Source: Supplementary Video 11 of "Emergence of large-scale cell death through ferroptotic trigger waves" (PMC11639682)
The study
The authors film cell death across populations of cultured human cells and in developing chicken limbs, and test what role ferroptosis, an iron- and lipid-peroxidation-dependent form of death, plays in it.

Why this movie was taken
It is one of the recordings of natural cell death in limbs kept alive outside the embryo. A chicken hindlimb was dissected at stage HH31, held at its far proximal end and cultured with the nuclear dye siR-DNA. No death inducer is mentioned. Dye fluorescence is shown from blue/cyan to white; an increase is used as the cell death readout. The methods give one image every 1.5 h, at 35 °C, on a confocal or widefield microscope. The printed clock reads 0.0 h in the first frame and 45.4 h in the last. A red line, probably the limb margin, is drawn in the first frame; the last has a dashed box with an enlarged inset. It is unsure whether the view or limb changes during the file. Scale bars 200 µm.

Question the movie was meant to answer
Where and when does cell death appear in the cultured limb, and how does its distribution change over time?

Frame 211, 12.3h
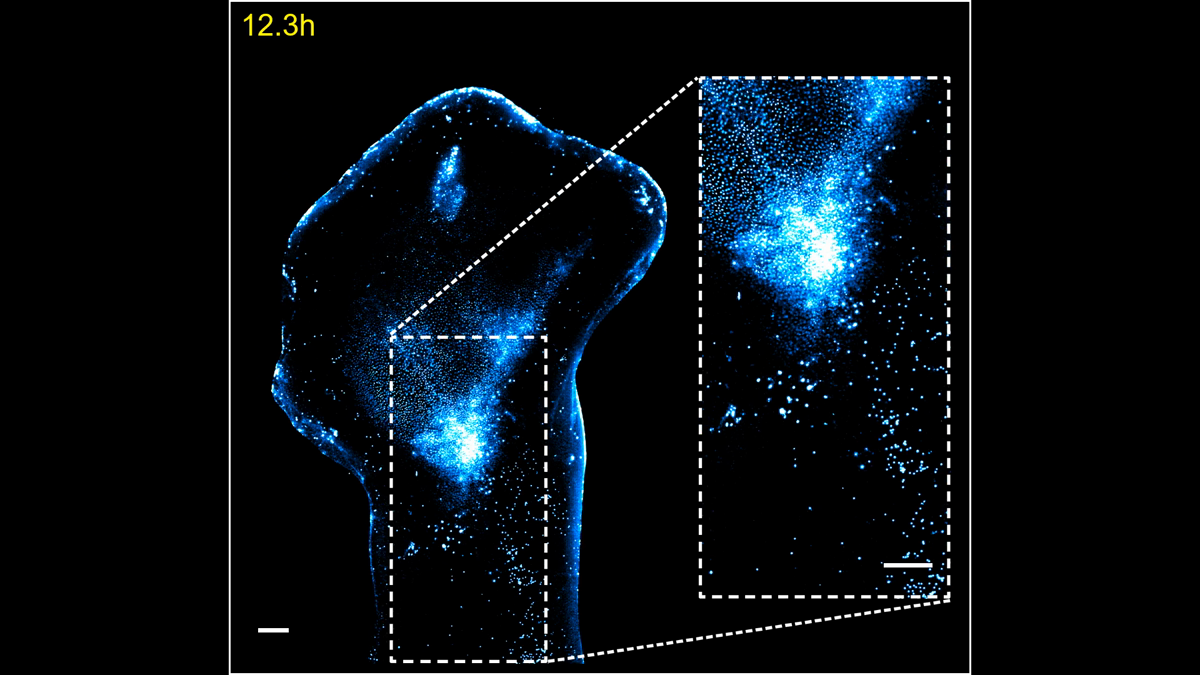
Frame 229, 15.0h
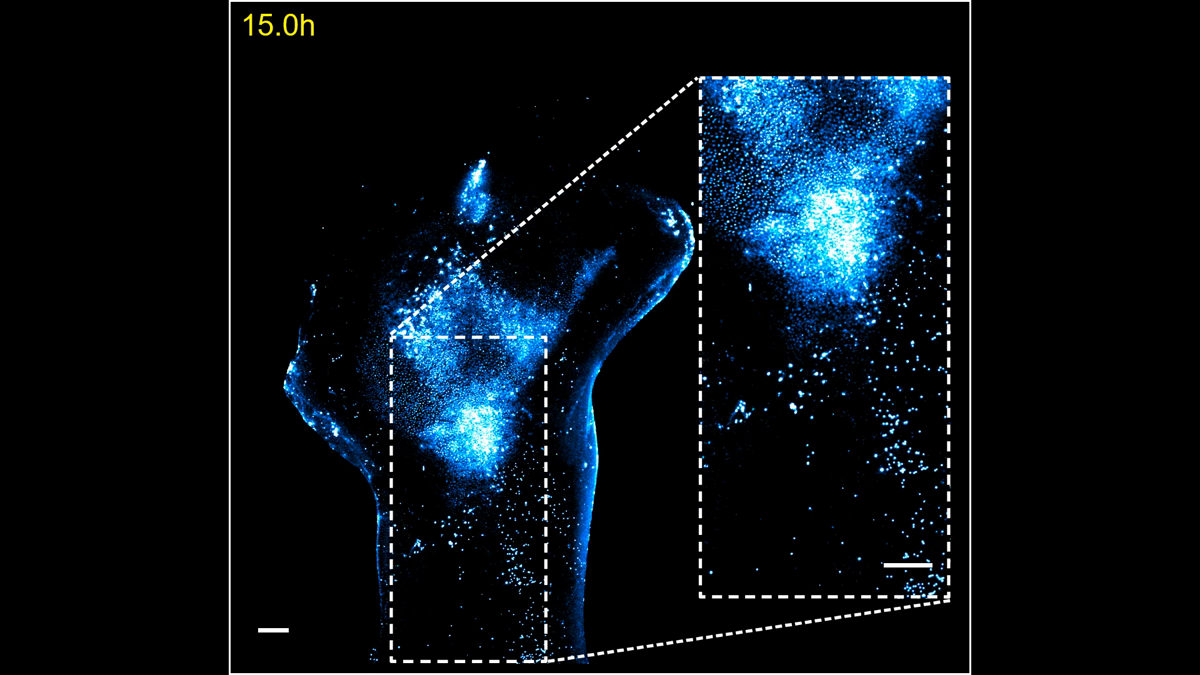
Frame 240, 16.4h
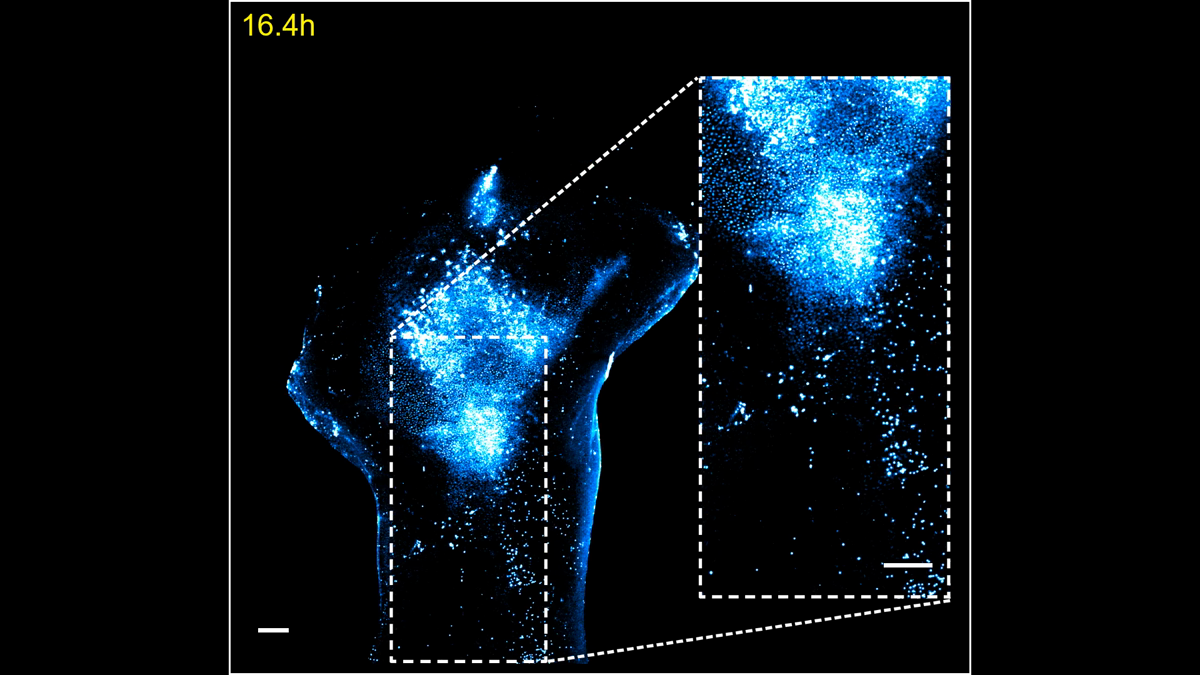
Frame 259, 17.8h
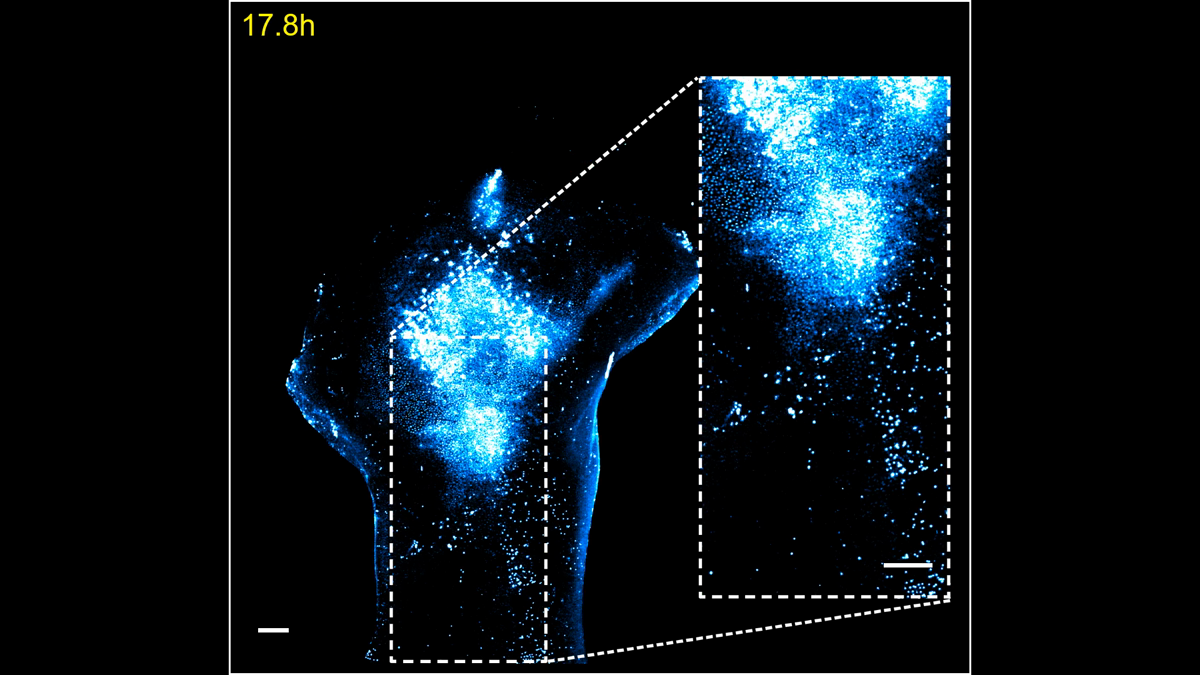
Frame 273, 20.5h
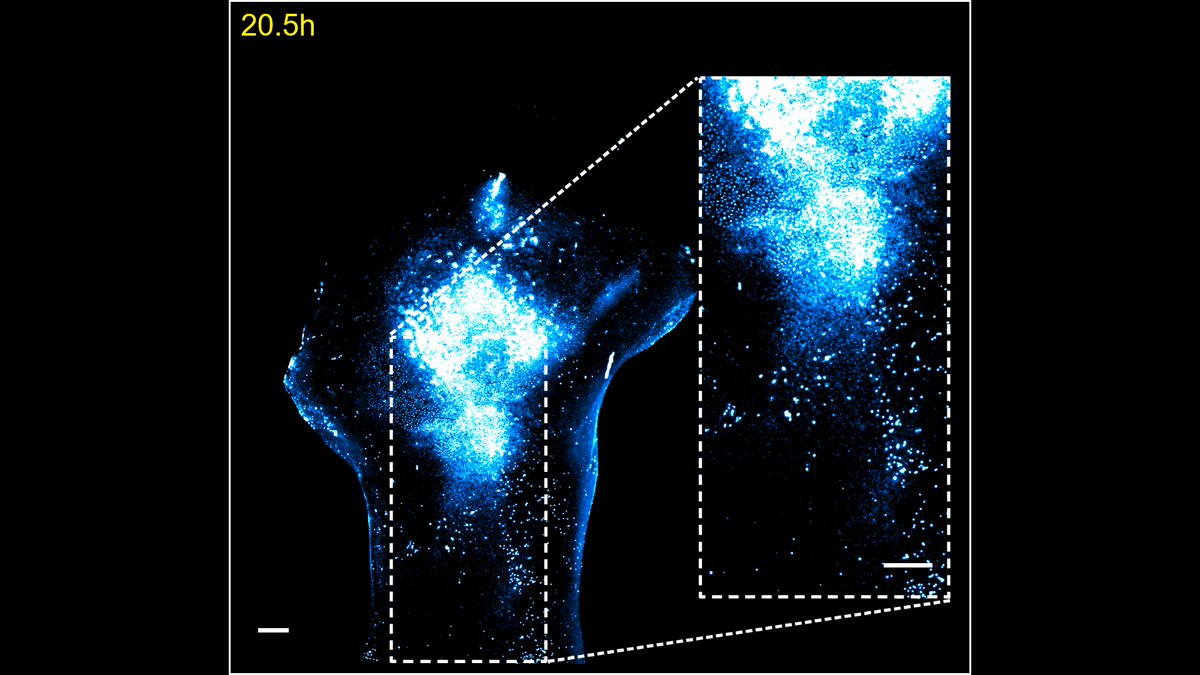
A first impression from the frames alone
Death waits for hours at a border and then runs along the shank. Seen: the core's proximal side gains only a short dim fringe between about 10 and 19 h while the foot intensifies. Between 20.5 and 24.7 h a dense field of nuclei fills several hundred micrometres of shank. Later, another lengthwise pause at 26-30 h is followed by a smaller advance to 32.9 h. Inference: this stop-and-go advance suggests a threshold or excitable response, with cells ahead first resistant and then sensitive. Separate tissue-specific clocks could give the same pattern. The cause of release is not known from the movie.

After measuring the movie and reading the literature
A waiting death edge, then a separate front
In two of two filmed chick legs the edge of an early dye-bright patch hardly moves for hours and a death front then climbs the shank, but in one of the two the front is made of different, more densely packed nuclei than the waiting patch, so waiting and running need not be one process.

What cannot be tested comes first: these movies are single views without depth, a cut or a redox readout, so no cause is shown.

The first reader saw death wait at the shank border and then run. A near-standstill followed by a run is present in 2 of 2 limbs. In Video 11 the limb slides and recoils by itself; once that is subtracted, the edge gains 26-96 um over 9.6 h in all ten settings tried, roughly a tenth of the later speed. In Video 10 the edge is steady from 11 to 16.5 h at 3 of 3 levels after removing a drawn box line that had biased my first reading. The run then goes at 1.5-2.2 um/min in Video 11 and 1.31-1.36 in Video 10, against the paper's 1.30 +/- 0.13. The second pause at 26-30 h is a slowdown, not a stop, on the mid axis.

Whether one front waits and is released is less secure. In Video 10 the parked patch is a sparse, regular mosaic, 73 nuclei about 17 um apart. From about 19 h smaller nuclei appear among them, reaching 144-160 peaks about 10 um apart. Waiting and running are then different nuclei, perhaps different layers; the layer is inferred. This holds for 1 of 2 limbs: Video 11 shows no change in spacing, at coarser pixels.

The later rise also starts just behind the edge before it starts beyond, and the order crosses the border in 6 of 6 fits. That suits a second front passing through. Deeper behind the edge the order fades or depends on the window, and scattered light could contribute. Early onsets on the right flank of Video 11 run inward from both ends, as a second site would give, but its 50% times do not agree.

I favour a separate later front (about 50%) over release from a barrier (25%) and timed sensitivity (17%). Both limbs change at 18-20 h on the printed clock, but two limbs of unknown shared start cannot establish a timer.

The paper already reports the spread, its speed and multiple sites; the authors conceded in review that fronts are hard to define in this limb. Figure 5e begins at 19.2 h, after the wait. The standstill and the two nuclear populations were not found in the parts read. The cut at 14-18 h, with depth-resolved imaging, would decide.

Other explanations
1. One front held at a resistant border and then released (first reader). For: real near-standstill in 2 of 2, run adjacent to it, speed about that of the paper's wave. Against: in V10 the two phases are different nuclei; later rise begins behind the edge. V11 alone does not exclude it. About 25%.
2. Separate timed or graded sensitivity with no relay. For: gradual in-place brightening, V11 speed 1.5-2.2 falling to 0.6 um/min, similar clock time in 2 limbs. Against: ordered, near-constant V10 front. Needs the cut. About 17%.
3. Depth, compression or late dye access alone: limb sags 11-15 h, more than one layer visible. Against: gradual 6-8 h rise, little motion after 15 h. About 7%, and likely a contributor to the apparent wait.
4. Display/gain step: under 1%.
My first draft's broad unordered onset is withdrawn: order across the border is present in 6 of 6 fits.

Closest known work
NEAREST, opened: PMC11639682 (source). Same movies; already has the run, its speed and multiple initiation sites. Left as new: the near-standstill before the run (2 of 2 limbs) and, in V10 only, a waiting sparse mosaic distinct from the later dense front.
PMC13503882, opened by keyword: review; warns ordered death may reflect pre-existing sensitivity gradients and notes the limb wave is unproven in 3D. No measurement of limb timing found.
PMC13440254, opened by keyword: review; limb death waves confined by PUFA level; no wait found.
PMC3461022, abstract only: pinned bistable fronts on networks, a theoretical parallel.
PMC11947162, abstract only: contact-dependent ferroptosis spread.

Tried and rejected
Second pause as a true stop. Gain step. Drift as the cause of the run: about 10 um per interval or less after 15 h against 100-180 um steps. Own first claims withdrawn: 'no advance' in V11, nine-hour V10 wait (box line), right flank unordered (a single straight line hid a V shape), broad synchronous onset. Failed measurements: main scale bar script; V10 core-edge motion window, which read near 0 and probably followed the fixed drawn box, while the inset gave 101-137 um; V10 gauss fronts in a check, caught by the lower box line. Main-view scales were read by eye.

